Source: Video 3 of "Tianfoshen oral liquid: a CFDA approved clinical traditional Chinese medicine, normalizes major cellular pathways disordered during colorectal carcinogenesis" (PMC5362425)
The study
The authors culture several human colorectal cancer lines and one colonic epithelial line (NCM460) with or without Tianfoshen oral liquid (TFS), a mixture of eight medicinal ingredients, and ask how it affects the cells.

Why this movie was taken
It belongs to a set of paired movies, with and without TFS. This one is most likely HT-29 cells without TFS, as the comparison for the same line given 2.63 mg/ml. Cells sit in a 96-well plate in an IncuCyte ZOOM live imaging system. Imaging is phase contrast with no fluorescent marker, so grey levels report only cell outlines and edges. Single panel; field 2.40 x 1.80 mm; scale bar 500 µm. Scans are 1 h apart, and the printed clock runs from day 0, 0:00 to day 2, 0:00 (48 h).

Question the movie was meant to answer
How do the cells and the area they cover behave over 48 h in this culture condition?

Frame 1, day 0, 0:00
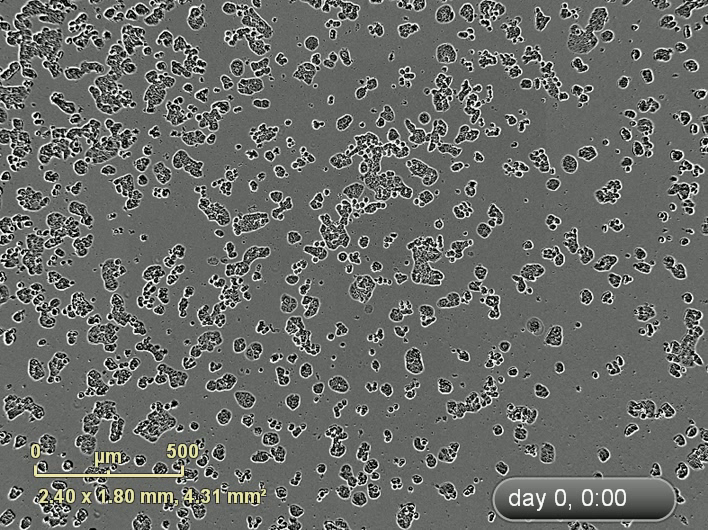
These are most likely HT-29 cells, a human colorectal adenocarcinoma line, growing on plastic without TFS. In other work, HT-29 cells keep their epithelial character: integrins anchor them to the substrate, E-cadherin junctions hold neighbours together, and they grow as cohesive islands rather than scattering. Mutant APC and BRAF drive their division, with a doubling time of roughly a day. A colony can therefore cover more area in two ways, by its cells flattening and crawling outward or by daughters being added. The 48 h record probes the sum of both, minus any loss through death or detachment, and so sets the baseline against which the TFS-treated wells are judged.

At the start the culture is sparse and only partly spread. Cells sit as singles, pairs and small clumps, with a few islands of dozens of cells, leaving most of the plastic bare. Many clumps are lobed like bunches of grapes, each rounded cell outlined by a bright phase halo, which suggests weak spreading and junctions not yet drawn tight. Other islands already have flatter interiors and smooth shared margins, so adhesion and compaction are probably under way there. Clumps this large probably came from incomplete dissociation or settling together at seeding. Cells lie denser toward one side, so neighbouring colonies there should meet first.

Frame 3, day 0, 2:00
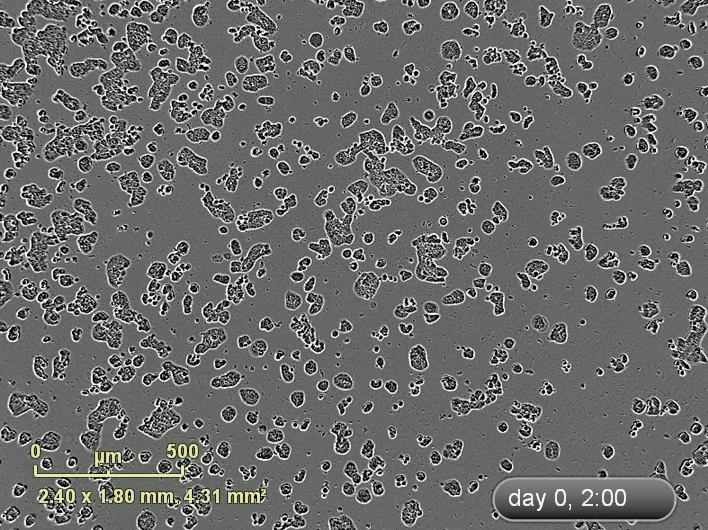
The cells in many clumps are drawing together into compact islands, while the colonies gain little ground on the bare plastic. In the central chain and in several clumps on the denser side, separately outlined, rounded cells give way to a more continuous interior within one smooth margin. Gaps between touching neighbours close progressively across both hourly scans. E-cadherin contacts are probably lengthening as cortical actomyosin tightens the colony edge, with integrin-based spreading flattening the cells at the same time. Phase contrast cannot separate these contributions.

Two hours is under a tenth of the doubling time expected for HT-29, so rearrangement of existing cells explains this better than division. Most islands keep their positions relative to one another, which suggests they are anchored and that joining is mainly local. Compaction is uneven: many small clusters remain lobed and many singles remain round, so the culture is still settling, and early changes in covered area would be a poor measure of growth.

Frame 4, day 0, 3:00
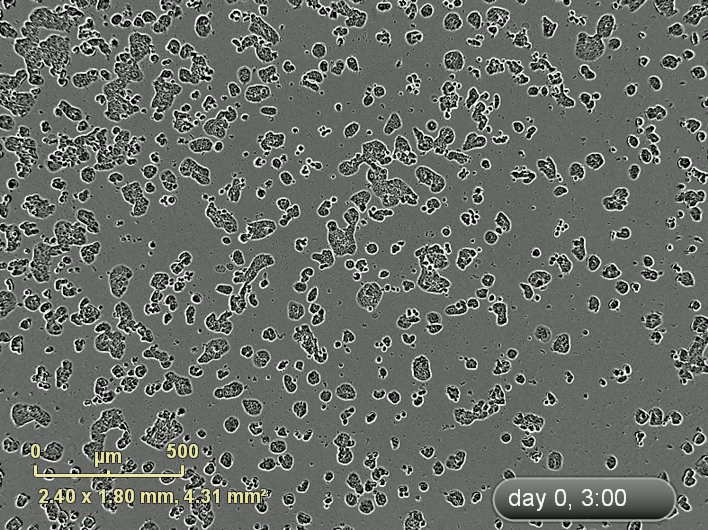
Colonies keep consolidating, but not all in the same direction: some islands tighten and join while others loosen. On the denser side, two neighbouring islands smooth their margins and lose the outlines of individual cells. Nearer the centre, a loose string of rounded cells draws into one elongated island. Close by, an elongated colony and the clump below it become linked by a narrow neck of cells. Protrusions probably met across the short gap and formed cadherin contacts, since both partners stay nearly in place.

Against this trend, the large irregular cluster on the denser side looks lumpier, with rounded cells outlined again, and parts of two islands elsewhere do the same. Nearby islands smooth over the same hour, so a focus change is unlikely to explain it. Young contacts are probably still giving way under cortical tension, or cells are piling up as the sheet contracts. Compaction is therefore less steady than my last note implied. Covered area shows no clear gain.

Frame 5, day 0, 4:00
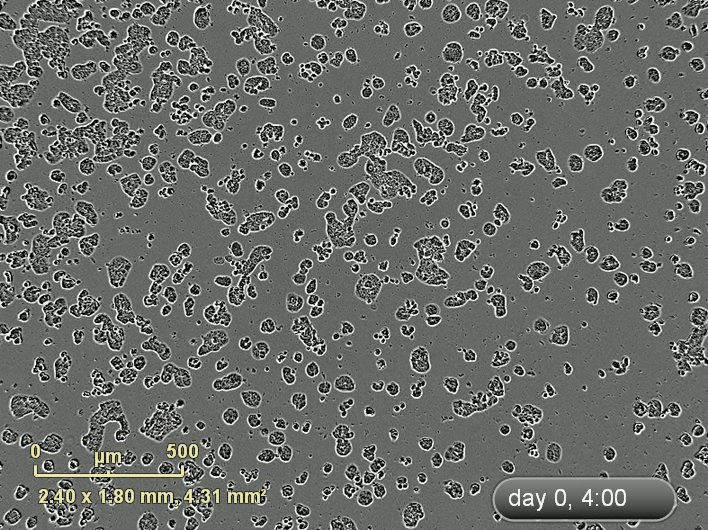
The colonies are still remodelling their contacts, with tightening and loosening side by side and no clear gain in covered area. The large irregular cluster on the denser side partly recovers: some rounded cells that stood out an hour ago are again drawn into continuous lobes with smoother margins. Its lumpiness was therefore at least partly reversible, which argues against cell death or lasting junction loss there. Nearby, a clump pulls in its curved side arm to form one compact island, and an open, angular cluster rounds up, probably as contacts lengthen and edge actomyosin contracts.

Other colonies go the opposite way. Two bilobed islands develop sharper clefts at their waists, and an elongated island shows rounded cells again. Each lobe is probably contracting around its own centre, straining the junctions between them, although cells rounding or piling up could look similar. The narrow neck formed earlier persists, so that link has held for another hour.

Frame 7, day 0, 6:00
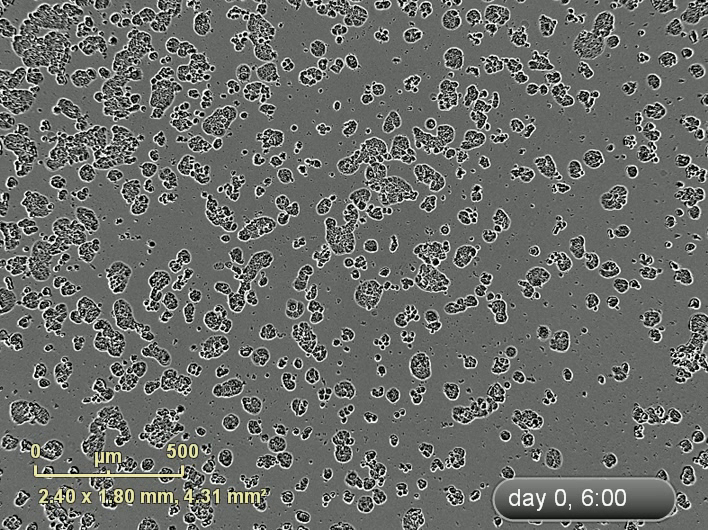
The colonies continue to remodel, and some now complete their mergers while others pinch into separate lobes. On the denser side, a lobed island loses its clefts over two successive scans and becomes one smooth oval. Toward the centre, two neighbouring clumps join across a short gap. Both fit junctions lengthening between touching cells while edge actomyosin rounds the new outline, with little need for new cells.

The large irregular cluster instead tightens into two compact masses, with a cleft deepening between them while contact remains below. The double island near the centre also narrows at its waist, its upper half turning lumpier. Each lobe is probably contracting around its own centre, so local compaction can strain the bridge between lobes. Near the lower edge, a broad cluster shows rounded cells again, perhaps through weakened contacts or piling up.

The narrow neck formed at 3:00 still holds. Covered area has begun to edge up, from about 26% to 28% of the field over these two hours, on the sparse and dense sides alike. Spreading of existing cells or the first daughters could supply this.

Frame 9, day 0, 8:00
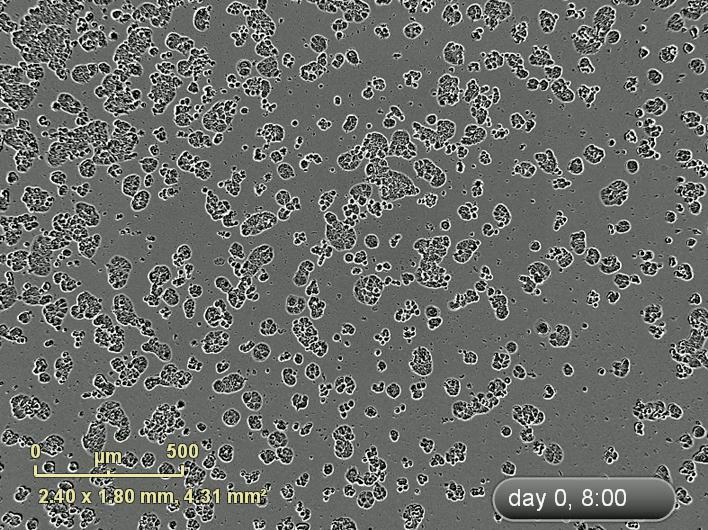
The colonies are still trading compaction for loosening, and some contacts that looked strained have held. The double island near the centre does not split: its halves draw together over both scans into one column with a broader bridge. This weakens my suggestion that contraction within each lobe was pulling it apart. On the sparser side, a bilobed island fills its cleft and becomes one smooth oval, and the two-horned central island rounds up. Growing junctions plus tension along the colony edge would produce both changes.

Meanwhile, the round island beside the double island goes from a fine, continuous interior to separately outlined cells, as does a smooth oval on the denser side. Both keep a closed outer margin, so their cells probably round or pile up inside without leaving. Synchronous mitotic rounding of so many cells is unlikely, and the horned island stays smooth nearby, which argues against a field-wide focus shift. Covered area keeps climbing slowly, to about 29–30% of the field, roughly a sixth more than at 3:00, so net growth is now detectable alongside the remodelling.

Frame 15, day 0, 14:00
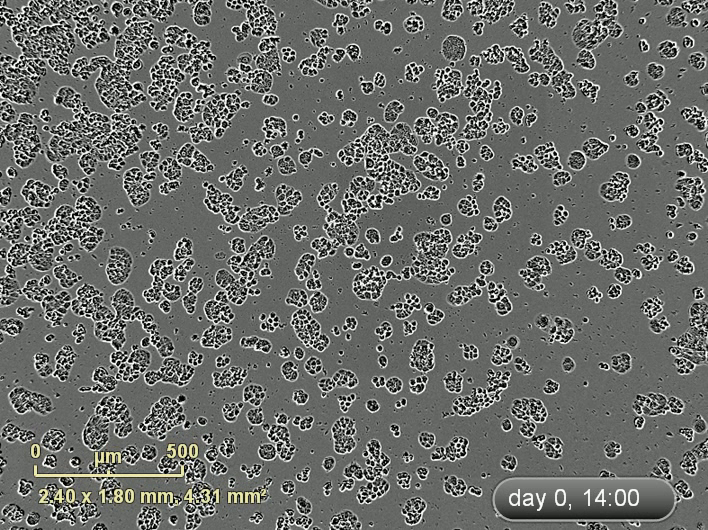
Cells in many colonies are now rounding or thickening individually, yet they stay together, and neighbouring islands keep joining. In the central triangular colony, the fine, continuous interior breaks up into separately outlined cells by about 10:00, and the flask-shaped island below follows by 11:00. The triangular colony stays that way through 14:00, while part of the flask is already turning finer again from about 13:00. The smooth state is therefore often temporary, not the settled end point I first implied. Cortical contraction, cell enlargement or piling up could each explain the change. A small island near the top goes the other way, from lumpy to a smooth disc by about 10:00, which argues against a uniform focus shift.

Meanwhile, gaps narrow within the central chain, and three clumps beside it link into an arc, probably as cells at their edges meet and form new cadherin contacts. The double island remains one column, so its broader bridge has lasted. Covered area rises from about 29% to 35% of the field in six hours, on both the denser and sparser sides. Separately outlined cells become more numerous in step, which points to division beginning to add daughters, although clearer outlines would also raise such a count.

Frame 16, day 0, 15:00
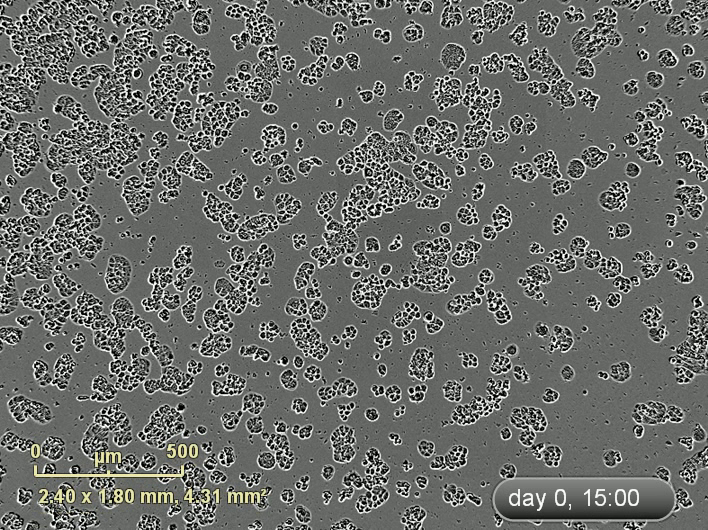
The colonies mostly hold their arrangement over this hour, but several islands show a more continuous interior. The flask-shaped island below the central triangular colony, lumpy at 11:00 and recovering since about 13:00, keeps a flatter, finer-textured part. The upper lobe of a bilobed island on the sparser side does the same, and a small oval above the triangular colony has a smooth outline. The triangular colony itself keeps its separately outlined cells. This partial reversal fits fluctuating cortical tension and cell height within connected islands better than progressive junction loss or irreversible piling up, though phase contrast cannot measure either.

The triangular colony and the clump on its flank now form a tighter front, probably as their edge cells lengthen shared contacts. The double island stays one column and the narrow neck still holds. No widespread cell loss is visible, and covered area keeps rising, to about 37% of the field, nearly half as much again as at the start.

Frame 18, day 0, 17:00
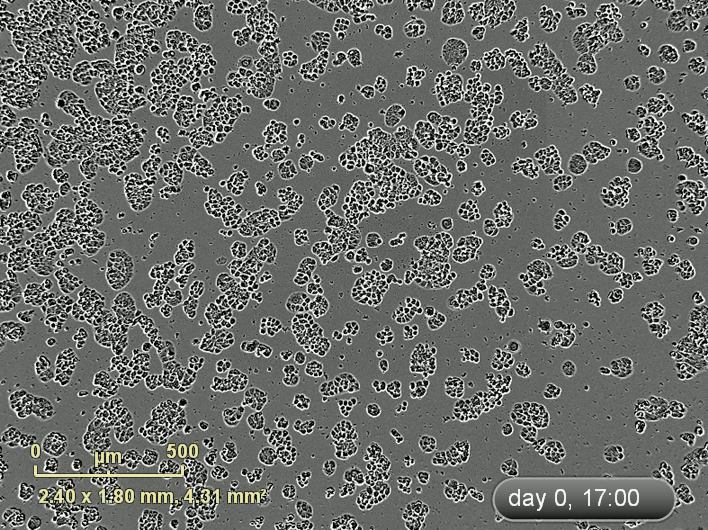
The cells keep changing shape locally, even within one connected colony. In the lower part of the central triangular colony, separately outlined cells give way to a finer, more continuous interior, while the patch on its upper flank, smooth at 15:00, becomes lumpier. Opposite changes so close together argue against a focus shift or a colony-wide programme. They fit cells flattening or thickening as cortical tension and contacts shift, and the lower part's recovery weakens piling up as a lasting explanation there.

A large round cell with a ringed outline now stands out in the notch on the colony's left flank. A cell of the same form has sat in this place since the first scan, 17 hours ago, so it is not rounding for an ordinary mitosis; a quiescent, arrested, vacuolated or slowly dying cell fits better. On the sparser side, two small clumps draw together into one uneven cluster, probably through new cadherin contacts, while a nearby oval island develops a more ragged margin, perhaps from edge cells loosening or protruding. The double island remains joined. Covered area reaches about 39% of the field, continuing the slow, steady climb.

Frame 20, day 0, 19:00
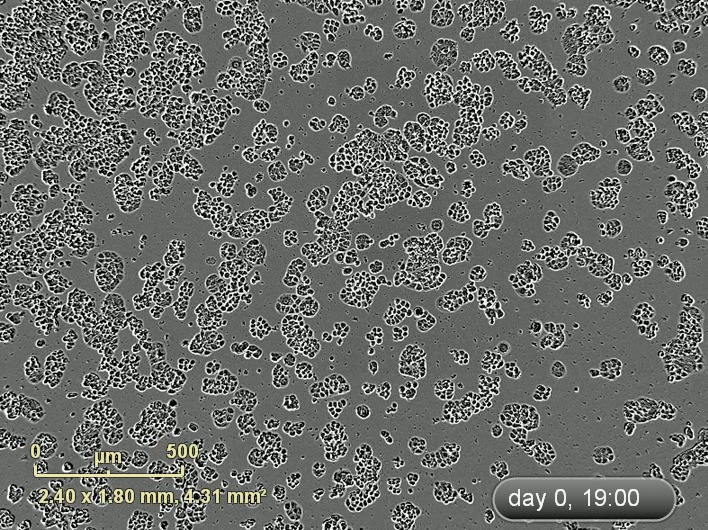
The cells keep changing shape within connected colonies, with loosening and compaction again side by side. On the denser side, the large oval island has a fine interior at 15:00–16:00; by 18:00–19:00 its cells form a mosaic of broad, angular polygons with thin sharp borders inside a closed, smooth margin. These cells look flattened against each other and the plastic rather than rounded, so clear outlines need not mean loosening. The small oval above the central triangular colony does turn lumpy and notched, undoing its smoothing at 15:00, probably as some cells round up without leaving their neighbours.

Nearby, an elongated colony does the opposite: smooth, round-edged lobes emerge within it over both scans, probably where contacts lengthen and cells flatten. To its upper side, a lobed cluster fills some of its clefts and gains a smoother front.

The islands' common displacement by 19:00 is a field shift, not migration. Neighbouring colonies largely keep their spacing, so they remain anchored. Covered area is now about 41% of the field, up two points in two hours. No single division can be identified at this scale, but spreading alone must supply the gain if none occurred.

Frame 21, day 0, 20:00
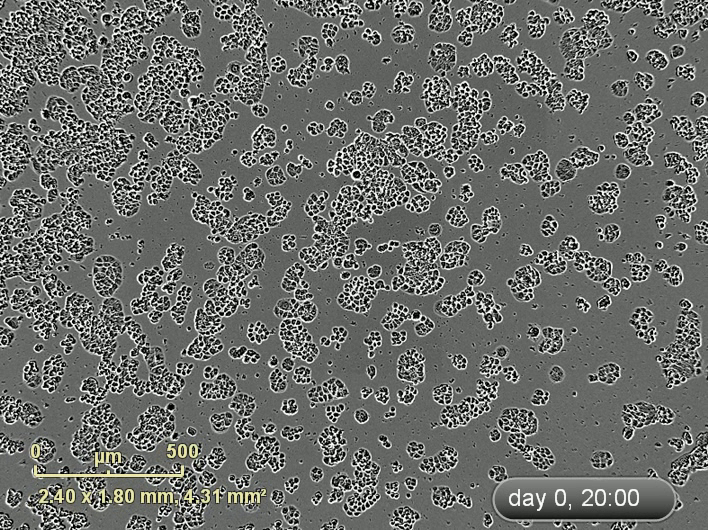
The colonies keep remodelling while they slowly expand, and this hour favours tighter contact around the central triangular colony. Its clefts narrow between the upper and lower parts and beside the left lobe, while two rounded lobes on its upper flank press into a more continuous group. Cadherin contacts are probably lengthening as cells flatten against each other, with cortical tension drawing the lobes together. On the sparser side, the upper lobe of a lumpy island likewise becomes a smoother oval. The oval beside the double island instead shows more distinct cells within its closed margin, so loosening still occurs locally.

The round cell in the triangular colony's left notch remains and is now uniformly darker. A cell of this form has held that place for all 20 hours, far too long for an ordinary mitosis, in which rounding usually lasts about an hour; a quiescent, arrested or slowly dying cell fits better. No fragments or daughters are visible. Covered area is about 42% of the field, roughly two thirds more than at the start.

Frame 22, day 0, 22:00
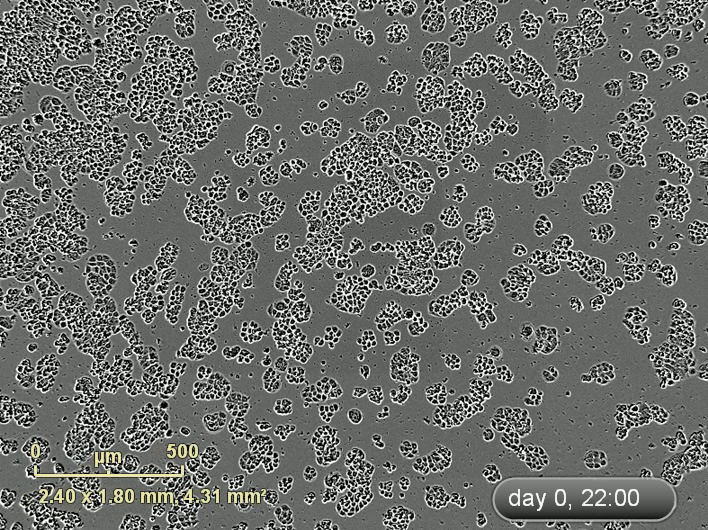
The cells in several colonies are becoming individually distinct again while the colonies stay joined. In the upper part of the central triangular colony, the finer patch present at 20:00 now shows separately outlined cells, as does a smooth lobe of an island on the sparser side. Cell height and cortical tension are probably still fluctuating. A disc near the top stays smooth, which argues against a uniform focus change.

Contact is also extending locally. The short string of cells beside the double island lengthens and now touches it, probably ready to form cadherin junctions. The rounded island below the triangular colony becomes more angular, with broader, polygonal cells and a pointed corner, which suggests edge cells gripping and spreading on the plastic.

The long-standing round cell in the triangular colony's notch is now narrower, probably squeezed as the sheets on either side close in; neither daughters nor fragments are visible. Covered area rises from about 42% to 44% of the field. Well-isolated islands that have merged with no one now cover about two to nearly three times their starting area, and more cells can be made out inside them. Division must therefore be supplying part of the growth.

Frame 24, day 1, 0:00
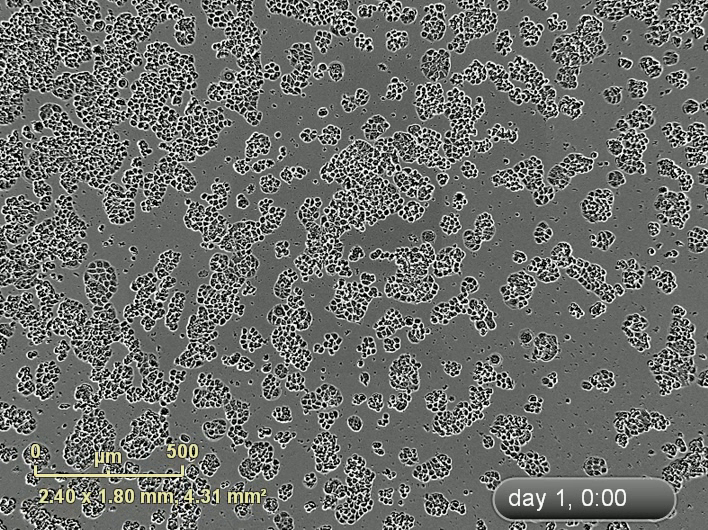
The cells around the central triangular colony extend their shared contacts, and several clumps that only touched are becoming single islands. On its right flank, two rounded lobes lose the cleft between them and form one oval, while its cells become more separately outlined. Junctions can therefore lengthen between lobes while individual cells round or thicken. On the sparser side, a lobed island becomes angular and links more broadly with the clump below, probably through cadherin contacts and edge-cell spreading. The rounded island below the colony also keeps its angular shape.

The cell in the left notch persists as a narrow dark body wedged between the closing sheets, so it has been incorporated rather than lost.

After a full day, roughly one expected doubling time, covered area has grown from about 25% to 46% of the field, nearly double. The number of separately outlined cells has also about doubled, while the area per outlined cell has hardly changed. Added cells, not just flatter ones, therefore explain most of the gain. The count is rough, because tightly packed or stacked cells cannot be resolved and no single mitosis can be followed.

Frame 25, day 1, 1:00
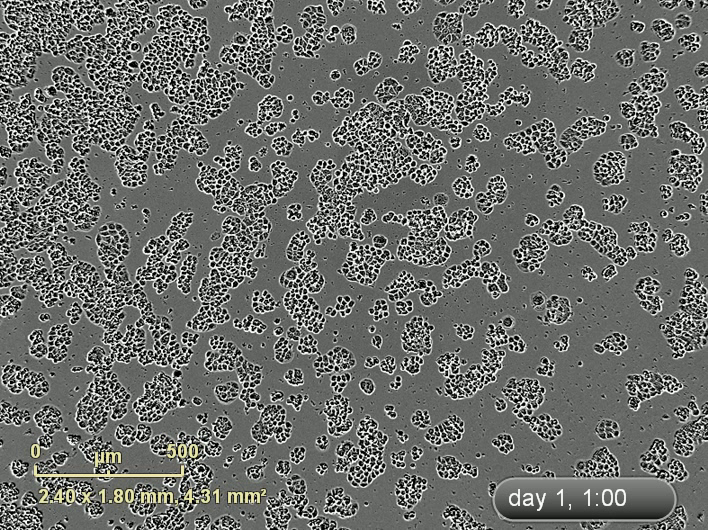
The cells continue local compaction while the anchored colonies keep their arrangement. The small clump touching the angular island below the central triangular colony goes from several bulging cells to a smooth, nearly round body, probably as junctions lengthen and edge actomyosin tightens. The small oval above the triangular colony has lost the notch it showed in the evening; its cells are now angular and separately outlined inside one closed margin, and its lower side nearly meets the colony below. Its cells can therefore loosen and close up again, as expected from fluctuating tension rather than lasting junction loss.

The angular island keeps its pointed corners beside the compacting clump, so edge-cell adhesion there is probably resisting the rounding pull of cortical tension. The double island stays joined, although a finer patch now appears in its lower half, where cells may be flattening.

All colonies are displaced together by a field shift, not migration. Within the area common to both scans, cells cover slightly more ground than an hour ago, about 47%, in line with the steady rise. No single division can be identified.

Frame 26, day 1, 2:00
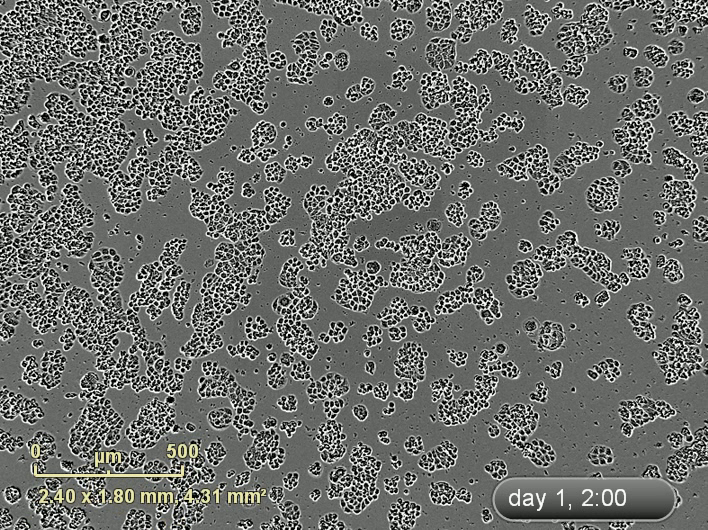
The anchored colonies keep their arrangement while cells inside them change shape, and this hour favours spreading at some edges. On the sparser side, the island right of the central triangular colony draws its bulging cells into straighter sides and a sharper corner, with broader, polygonal cells behind it. Edge cells there are probably gripping the plastic while junctions lengthen between neighbours. Farther toward that side, a rounded island gains a finer patch in its interior, where cells may be flattening.

The small oval above the triangular colony now presses its lower side against the colony's upper edge, its interior otherwise little changed, so a new contact is probably forming there. The clump beside the angular island stays round and the double island stays joined, so those contacts have held.

The common displacement is another field shift. Covered area is about 48% of the field. One hour adds too little to any isolated colony to see by eye, but these colonies are now clearly larger than they began, so growth is steady though no division can be identified.

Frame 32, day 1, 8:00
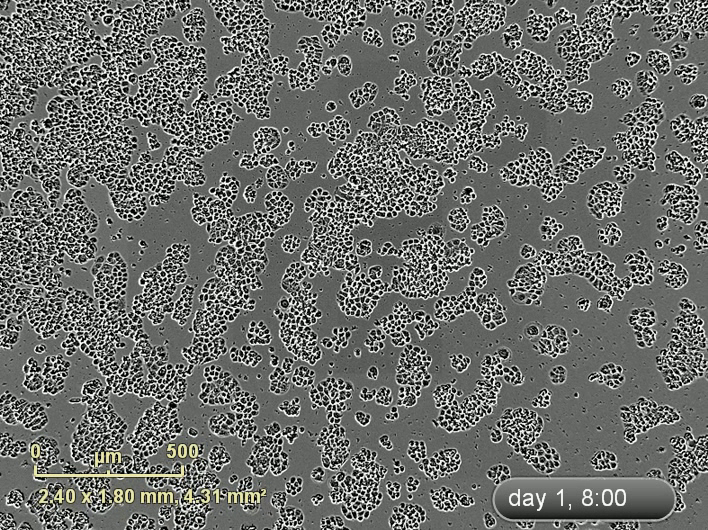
The colonies around the central triangular colony are fusing more completely, and over these six hours the joins build up rather than coming and going. The oval on its right flank loses its remaining cleft by about 5:00 and stays part of the colony through 8:00, while the small oval above it gains broader contact with the colony's upper edge, with flat, elongated cells along the seam. The lobes of the double island also draw into a more continuous mass. Lengthening cadherin contacts probably hold these joins while cortical tension evens out the margins. Fusion is selective: the compact clump beside the angular island touches it but keeps its own closed, round outline.

Beside the double island, a lone round cell that was compact and bright on day 0 is thinning into a pale, widening disc with a dark centre. It has not divided in 32 hours, so it may be an arrested cell spreading very thin, or a dying, swollen one.

Covered area rises from about 48% to 54% of the field. Isolated islands also enlarge, and more cells can be outlined within them, so division probably contributes alongside merging. No widespread cell loss is visible.

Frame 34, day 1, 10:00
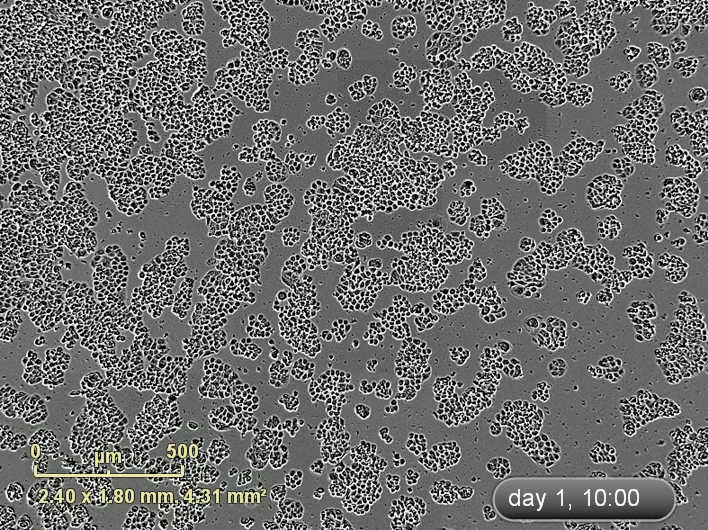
The cells in the central colonies keep extending their shared contacts. On the side of the large central colony facing the denser half, the cleft beside its rounded lobe fills in by 10:00. The winged colony just below meets its neighbour through a narrow neck of cells that is closer at 9:00 and still holds at 10:00. New cadherin contacts probably form where edge cells touch, with cortical tension then drawing the junction together.

Inside the winged colony, the finer patch on its outer lobe breaks up into separately outlined cells over both scans, yet the lobe stays joined. As before, cells there are probably thickening or rounding without losing junctions.

Isolated islands keep their spacing, so they remain anchored, and they still enlarge slowly. Covered area rises by about two points to 55–56% of the field, more than double the starting cover, and separately outlined cells have increased in the same proportion. The growth therefore comes largely from added cells, although no single division can be followed. No widespread cell loss is visible.

